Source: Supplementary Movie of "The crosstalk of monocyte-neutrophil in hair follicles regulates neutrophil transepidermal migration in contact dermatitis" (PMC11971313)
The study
The authors paint mouse ears with the irritant oxazolone to induce irritant contact dermatitis, image the skin of living, anaesthetised mice, and study how neutrophils cross from the dermis into the epidermis.

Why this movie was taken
It is part of the basic description of cell behaviour in inflamed ear skin, with imaging starting 18 h after oxazolone. The mice are bone marrow chimeras: Krt14-YFP recipients given Cx3cr1-GFP/Lyz2-RFP marrow. Red is RFP (neutrophils when GFP-negative); green is GFP (monocytes; GFP-positive cells count as monocytes even if also RFP-positive, so they may look yellow); blue is keratinocyte YFP, described as hair follicle keratinocytes in the matching figure. Multiphoton imaging, single panel, z-step 10 µm over 100 µm, about two frames per minute; the printed clock runs from 0 to about 179.6 min. Whether each frame is a projection or a single plane is not stated. Scale bar 50 µm.

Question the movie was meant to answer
Where are neutrophils and monocytes relative to hair follicles and the skin between them, and how do their positions and movement change over time?

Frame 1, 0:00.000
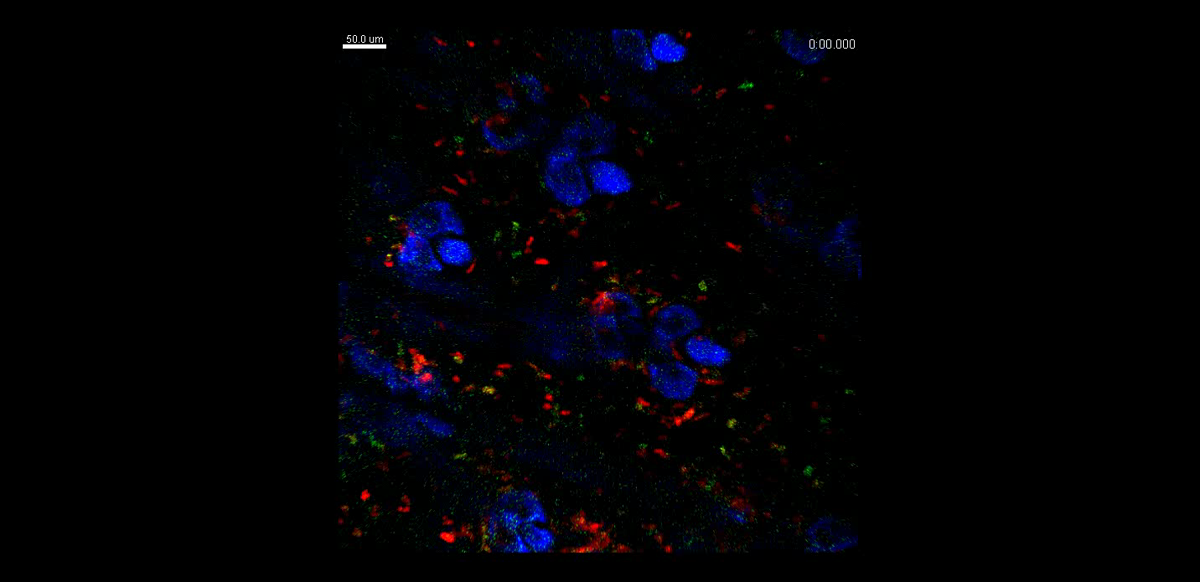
The ear skin is already inflamed 18 h after oxazolone, and marrow-derived leukocytes have spread through the tissue. Krt14-YFP keratinocytes form compact follicle units, several with a bright oval beside paler lobes, probably the follicle cut across next to its sebaceous gland. No continuous YFP-positive sheet of interfollicular epidermis is visible, so most of the skin between the units is probably dermis.

In other inflamed skin, stressed keratinocytes and resident cells release chemoattractants, and neutrophils leave dermal venules and crawl through the matrix. Monocytes arrive too and can become macrophages or dendritic cells. To enter the epithelium, neutrophils must also pass its basement membrane, and the follicle is one possible place to do so.

RFP-positive, GFP-negative neutrophils far outnumber GFP-positive monocytes, some of which also carry RFP, as expected because Lyz2 is active in both lineages. Many neutrophils lie singly between follicles, and their elongated bodies suggest crawling. Others crowd against particular follicles, with some signal overlapping the keratinocytes, while several follicles have few neighbours. Monocytes are scattered, a few beside these clusters.

Recruitment therefore already looks uneven. Overlap alone does not prove entry, since cells may lie above or below the epithelium. The movie will test whether clusters grow, persist or exchange cells.

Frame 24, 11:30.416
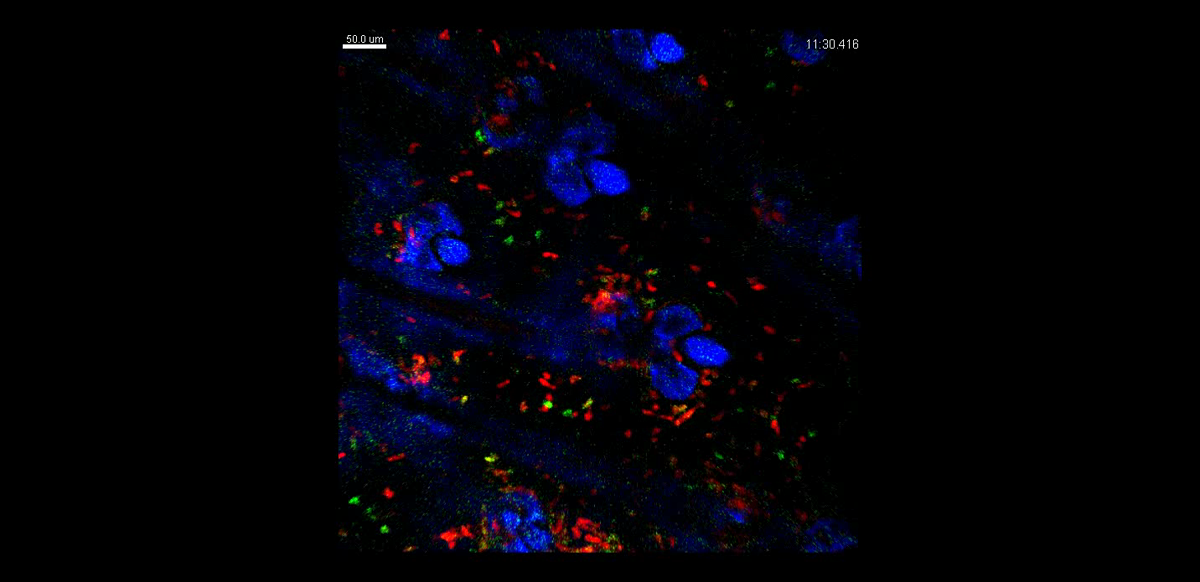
Neutrophil accumulation remains local over these 11.5 minutes: the interfollicular cells keep rearranging while the follicle-associated clusters hold their places. Elongated neutrophils in the dermis change position and shape between observations, as expected of amoeboid crawling, whereas the dense group against one side of the central follicle persists and gains a looser fringe of cells. The neighbouring follicle nearer the top of the field stays almost bare, so follicle keratinocytes alone do not seem enough to hold neutrophils. Probably local chemoattractants, including neutrophil-derived LTB4 as in other damaged tissue (PMC7372224), sustain particular sites.

Monocytes move too. A bright GFP-positive cell emerges among interfollicular neutrophils and lingers there, changing shape, while another appears to approach and reach the edge of a follicle that already holds neutrophils.

RFP, GFP and YFP signals all brighten together from about 8 min, so signal collection or depth has changed, and part of the added fringe may be cells becoming visible rather than arriving. Epidermal entry remains unproven.

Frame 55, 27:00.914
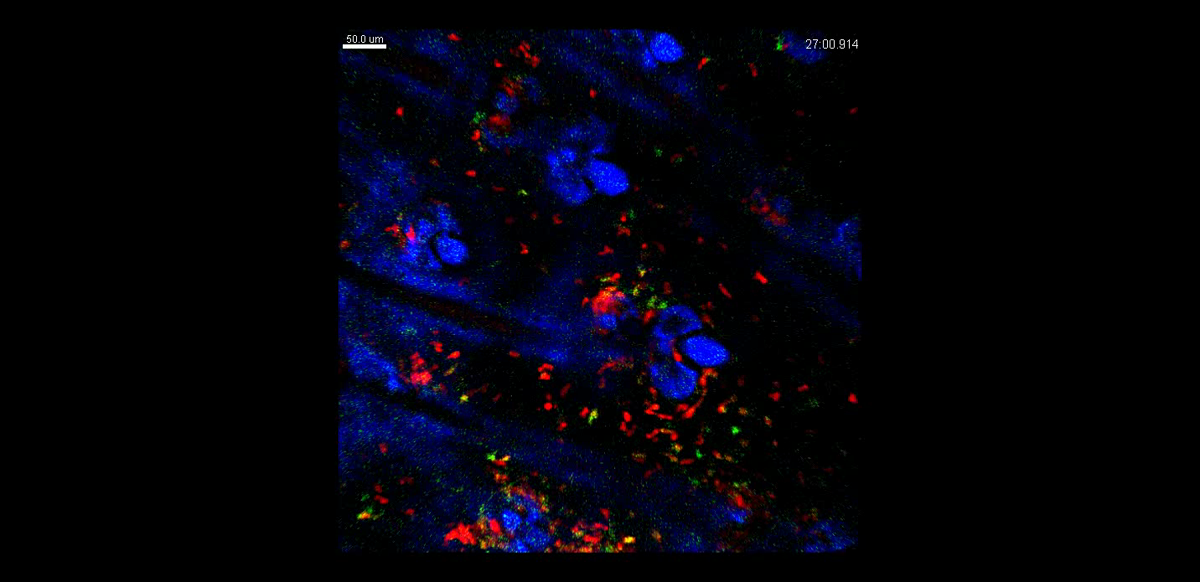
The follicle-associated neutrophil sites hold their positions within mobile surroundings. The dense central cluster stays in place for another 15 minutes, but the loose fringe noted earlier thins within about 5 minutes and only a few cells are there now, so its cells were not all captured; they may have crawled away or changed depth. The cluster is centred on a small YFP-positive structure beside the three-lobed follicle, so my earlier placement against that follicle was imprecise.

At the bottom follicle, by contrast, the hub spreads: RFP-positive cells come to line its upper and left rim, covering about 5% of its original outline at 15 min and 11% now, while the bare upper follicle stays under 1%.

At the three-lobed follicle, one RFP-positive body stays wedged in the cleft between lobes, while elongated neutrophils persist along the lower edge and more cells gather in the dermis just beyond. They probably follow perifollicular matrix or a vessel, but no breach of the epithelium is visible.

Monocytes behave unevenly. Those between the upper follicles disappear from view, one double-positive cell barely moves, and another lingers beside the central cluster for about 10 minutes as GFP-positive signal builds between cluster and follicle. Monocytes may be attracted by the same local cues, or scanning neutrophil-rich tissue.

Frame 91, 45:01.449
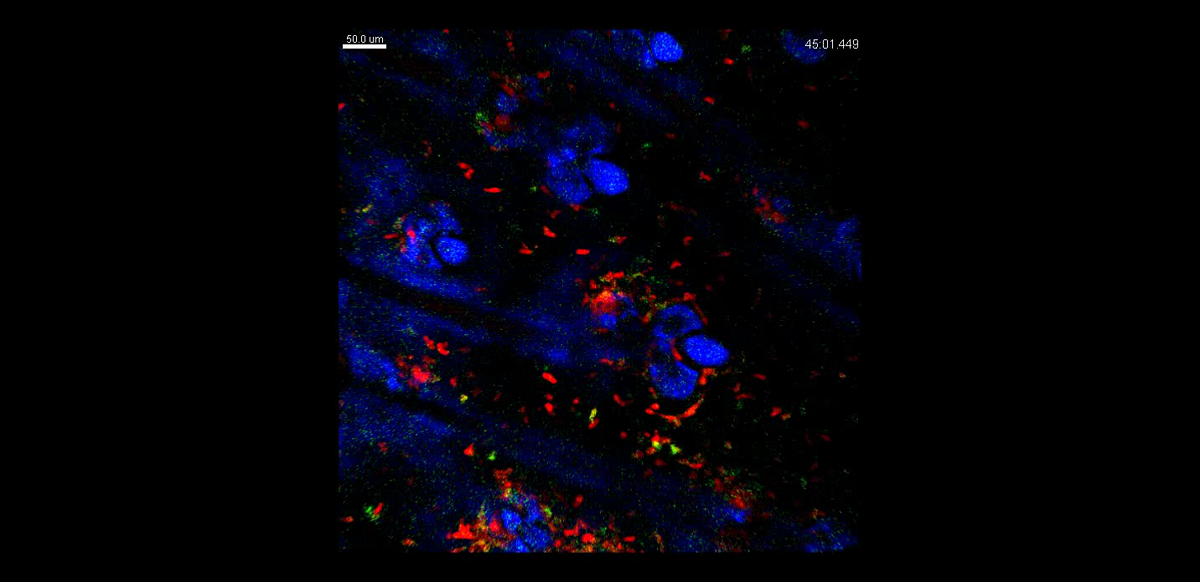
Neutrophils at the three-lobed follicle are following its outer border rather than visibly crossing it. The RFP-positive bodies along the lower lobe merge by about 33-36 min into a curved strand longer than a typical single neutrophil, so it is probably several cells end to end, following basement membrane, perifollicular matrix or a vessel. The strand later shifts but persists, and other elongated cells appear along the upper lobe. The body in the cleft hardly moves, so it could be a trapped neutrophil or, since Lyz2 also marks macrophages, a sessile GFP-low macrophage.

The bottom follicle keeps gaining neutrophils: RFP now covers about 15% of its original outline, up from 11% at 27 min, mainly around the rim, which fits continued recruitment to the follicle wall.

Monocytes split between sessile and mobile behaviour. What looks like one bright cell wavers above the central cluster, then moves about 20 µm to its edge between 36 and 42 min. Another appears below the follicle at 36 min and stays as neutrophils gather beside it, suggesting shared cues or contact.

Free neutrophils beyond the lower border thin out, although the follicle outlines barely change, so dispersal is more likely than a large focal shift.

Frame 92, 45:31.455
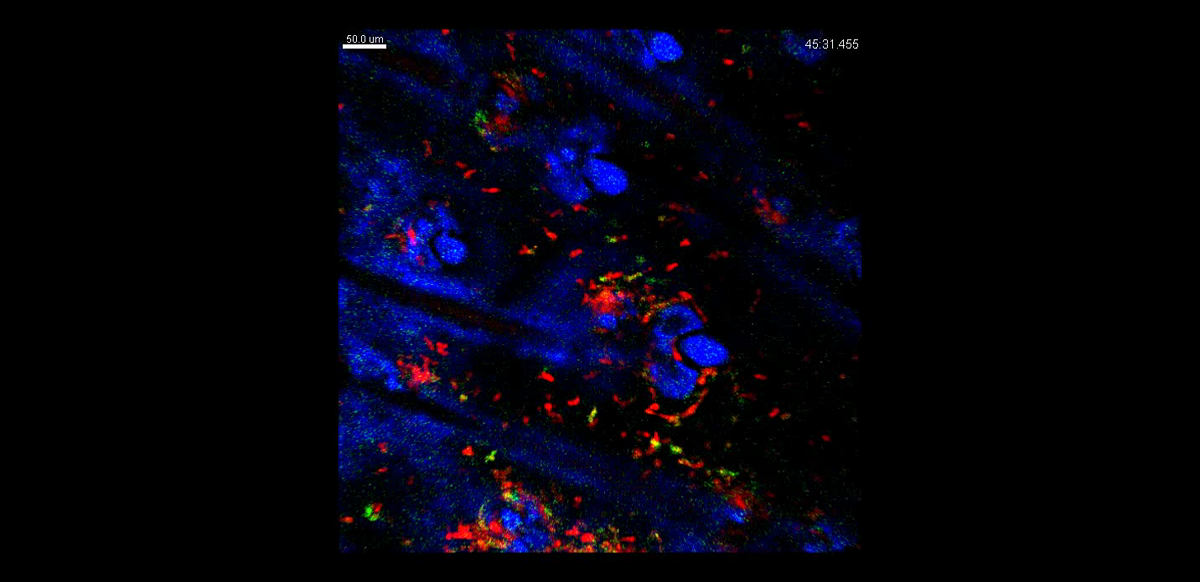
Over these 30 seconds, the neutrophils behave at two paces: interfollicular cells crawl while follicle-associated cells mostly reshape in place. Two neutrophils above the central cluster each shift about 5 µm, an amoeboid speed near 10 µm/min, whereas others nearby barely move. The central cluster and the cell in the three-lobed follicle's cleft stay put. The cluster in the lower left becomes more ragged and branched, yet two neutrophils beside it hold position, so its members may be extending protrusions or jostling without leaving.

RFP signal now traces more of the lower lobe's outer border, and mixed RFP and GFP signal outlines more of the bottom follicle. This fits leukocytes lying along the follicle sheath, but RFP, GFP and YFP signals all jump at this moment while the follicle outlines stay put, so brighter imaging has probably revealed cells already there.

The double-positive monocytes between follicles scarcely move, and no crossing into the epithelium is visible.

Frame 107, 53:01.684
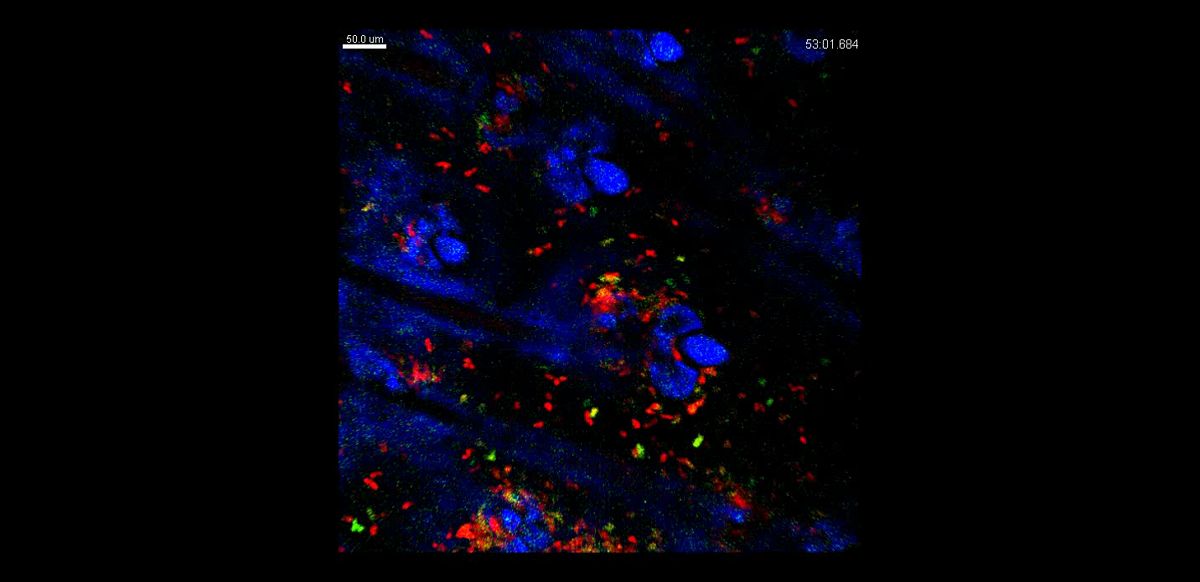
Neutrophils around the three-lobed follicle now behave like a temporary sheath. The strand along the lower lobe breaks up mainly after 50 min into several short bodies lying at the border or just outside it, supporting my guess that it was several cells end to end. RFP signal along the upper lobe also recedes. Some cells have probably detached, although the dimmer diffuse YFP allows for a small depth change. The body in the cleft stays fixed, and no entry into the epithelium is visible.

A free neutrophil above the central cluster shows the crawl-and-pause pattern: it travels about 48 µm in 4.5-5 min (near 10 µm/min), changing between rounded and two-lobed shapes, then stops about 20 µm from a second, nearly stationary neutrophil. Both are still separate at 53 min, so this is a pause near a neighbour, not a merger.

The two monocytes below the follicle part, moving about 23-25 µm in opposite directions (about 3 µm/min), so the cell I described as staying was only pausing. The stationary double-positive monocyte nearby again has a closely apposed neutrophil by 52 min. GFP-RFP signal compacts at the central cluster's upper edge, suggesting monocytes are being retained there.

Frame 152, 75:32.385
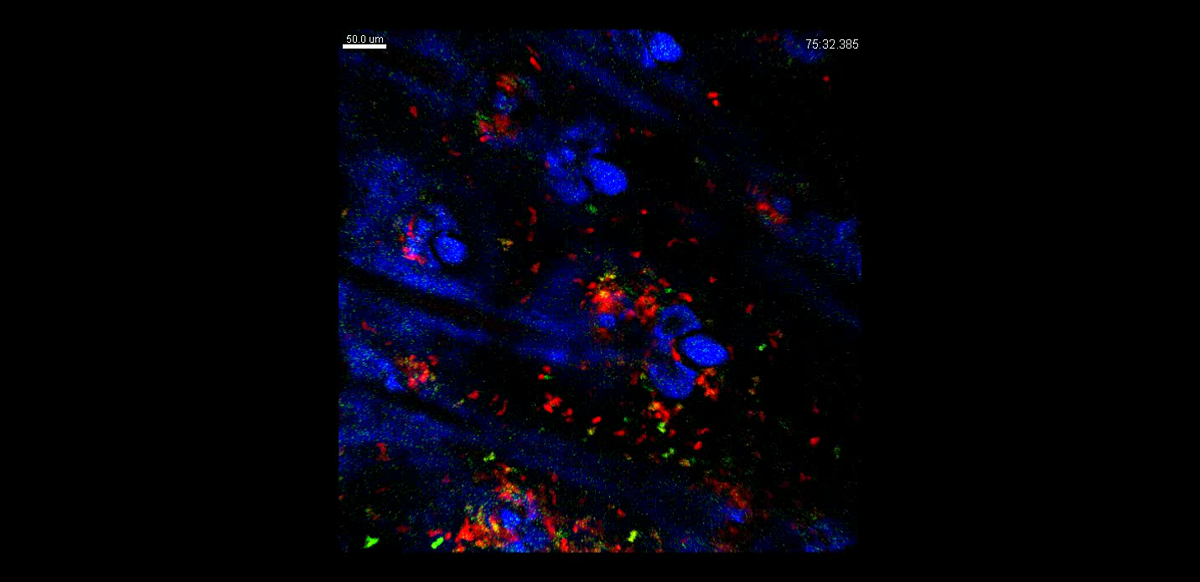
Neutrophil hubs enlarge while cells that had lined the three-lobed follicle regroup beside it. From 57 to 64 min, short and elongated bodies form an arc just outside the lower lobe. By 68 min its lower part is drawing together, and by 72 min it is a compact clump roughly 30-40 µm across, still outside the keratinocytes. The earlier break-up of the strand was therefore not simple dispersal. This resembles a small swarm, which in other tissues neutrophils amplify with LTB4 (PMC7372224), although the trigger here is unknown. A bright monocyte is clear at the clump's lower edge only by 72 min, so neutrophils probably gathered first and monocytes followed or scanned the site.

Scattered neutrophils between the central cluster and the upper lobe condense by 75 min into a band nearly twice as large, extending the hub toward the follicle. At the upper-left follicle, RFP-positive cells fill more of the gap between its round keratinocyte core and outer wall, and at the bottom follicle RFP cover of the original outline rises from 17% to 24%, with arcs of cells around its core. The body in the cleft persists. Elongated RFP-positive bodies also overlap keratinocytes of the left follicle. These positions fit cells inside the follicle unit, but cells lying above or below would look the same.

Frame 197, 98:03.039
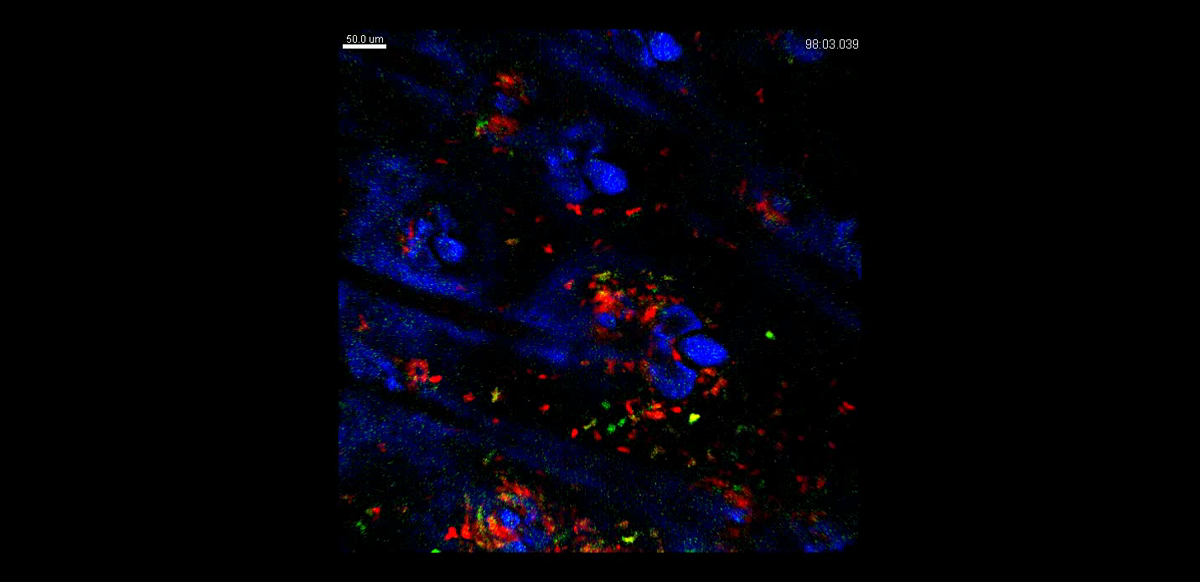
The swarm-like clump below the three-lobed follicle proves short-lived, while the central cluster keeps turning over its edge. The clump is still cohesive until about 87 min, then loosens, and by 98 min its neutrophils lie in a broken row about 60 µm long. Monocytes linger around it; one bright cell sits against its edge at 79-87 min and a similar cell lies farther out at 98 min, which suits scanning better than stable retention. Local attractant relay may be waning, but this movie cannot show that.

At the central cluster, neutrophils bulge from its top and toward the upper lobe at 79 min, then thin by 83 min, while the core and a bridge to the follicle remain. Neutrophils crawl past the upper follicle, four of them lined up just below it at 98 min, without accumulating on it, so access alone does not explain recruitment.

RFP overlapping the left follicle shrinks, weakening the case for stable entry there. The cleft body has stayed fixed throughout, making a sessile macrophage more plausible.

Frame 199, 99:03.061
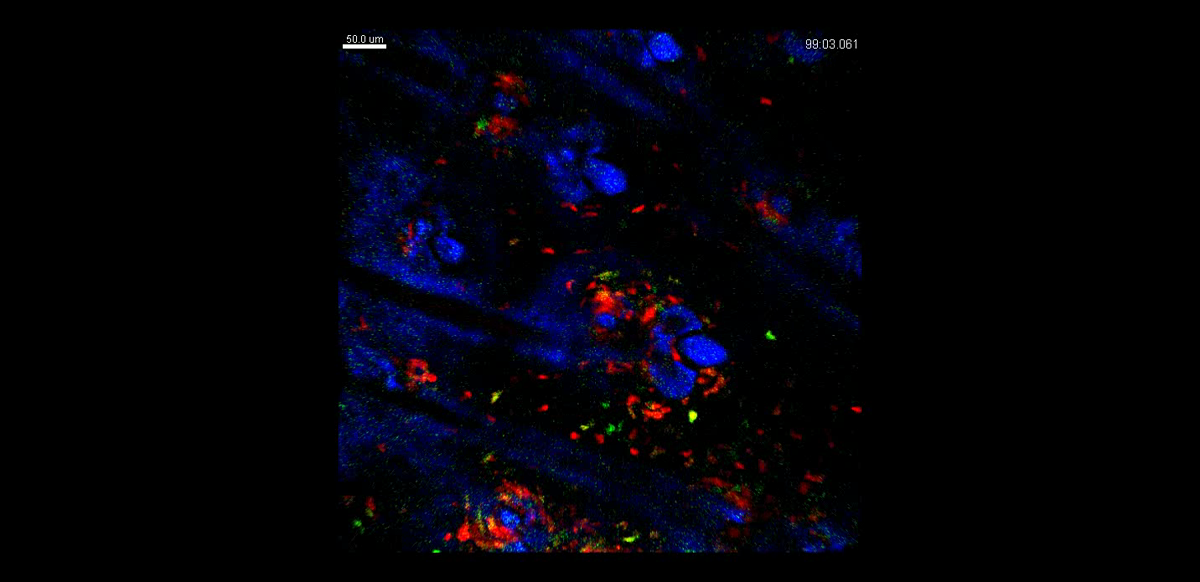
The neutrophils keep two paces even within one minute: free cells crawl quickly while the follicle-associated hubs hold still. Below the three-lobed follicle, one neutrophil appears to move about 10-12 µm into the neighbouring group, touching it by 98.5 min and becoming indistinguishable from it by 99 min. The loosening row can therefore still regain cells, so I should not read it as one-way dispersal; residual attractant or simple chance contact could explain this.

Another neutrophil just below that group glides roughly 12 µm past it and rounds up without joining. Toward the far right, a neutrophil stretches out and then shortens farther along, the extend-and-retract cycle of amoeboid crawling. Neighbours only change shape.

Monocytes are slower: the bright cell beside the group, the isolated GFP-positive cell right of the follicle and the double-positive cell to the left barely shift, though the last reshapes. The central cluster and cleft body stay fixed, and no epithelial crossing is visible.

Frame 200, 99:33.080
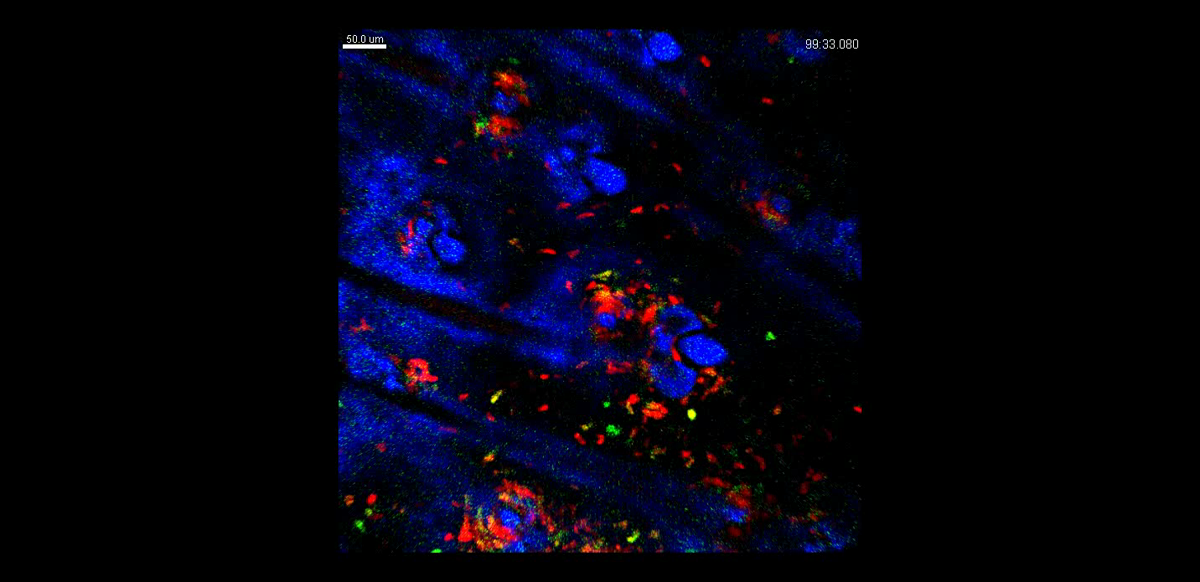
The neutrophils show no new recruitment over these 30 seconds; follicle-associated groups hold while free cells make small steps. RFP, GFP and YFP signals all brighten together while the follicle outlines stay in place, so brighter imaging probably accounts for the cells that seem to appear beside the upper and left follicles.

At the left follicle, the same elongated RFP-positive body stays alongside the keratinocytes with little displacement, which suits a cell lodged at the follicle border better than one crossing it. Between the follicles, one neutrophil in the row below the upper follicle shifts about 7 µm, and another farther down moves roughly 9 µm while its neighbour stretches, as in amoeboid crawling.

The bright monocyte by the former clump and the double-positive cell to the left barely shift, so monocytes again look slower. The central cluster and cleft body stay put.

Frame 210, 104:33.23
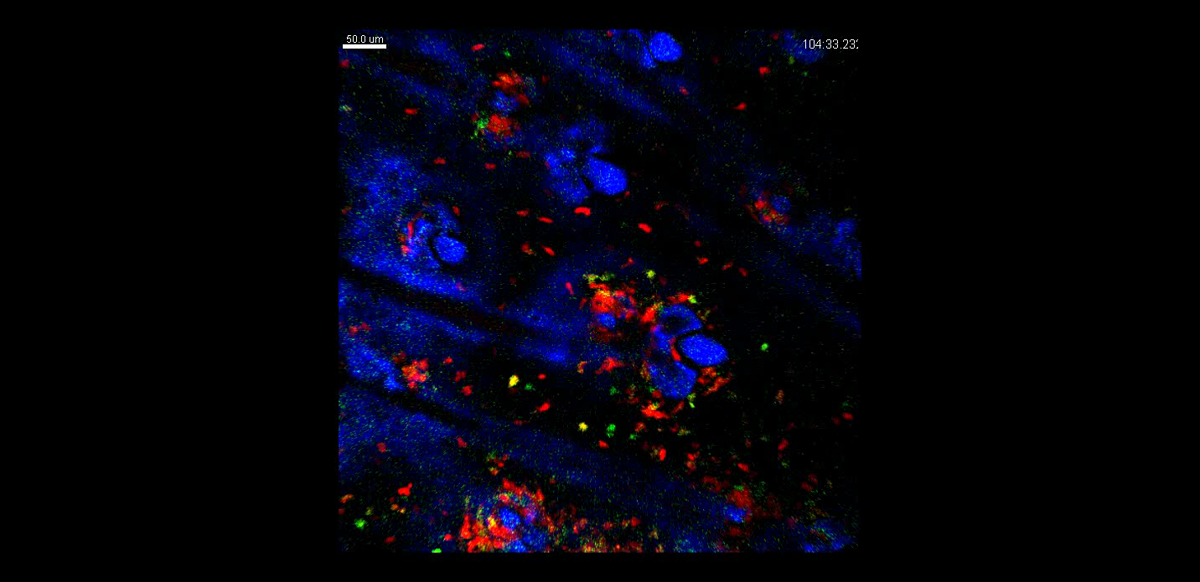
Monocytes now reposition while the neutrophil hubs stay anchored. The double-positive cell I had described as barely moving crawls steadily about 26 µm up and to the right between the lower-left and three-lobed follicles, roughly 5 µm/min, shortening from an elongated to a rounder body; its earlier stillness was therefore a pause. A second double-positive monocyte, closer to the three-lobed follicle, stays put. The bright monocyte beside the former clump drifts about 15 µm, stretches, and reaches the lower lobe's outer border by about 103 min. GFP-positive signal also appears at the upper lobe's tip, where RFP-positive cells lie. Monocytes may be scanning the follicle border or following local cues; none visibly enters it.

The lower-left neutrophil cluster loses its ring-like outline, becoming ragged, while one free neutrophil visible above it at 102 min moves roughly 13 µm toward it and others gather alongside. Local exchange or recruitment is probable, although cells may also have changed depth. The central cluster's core, its band toward the upper lobe and the cleft body persist; the band looks fainter only as all three reporters dim together.

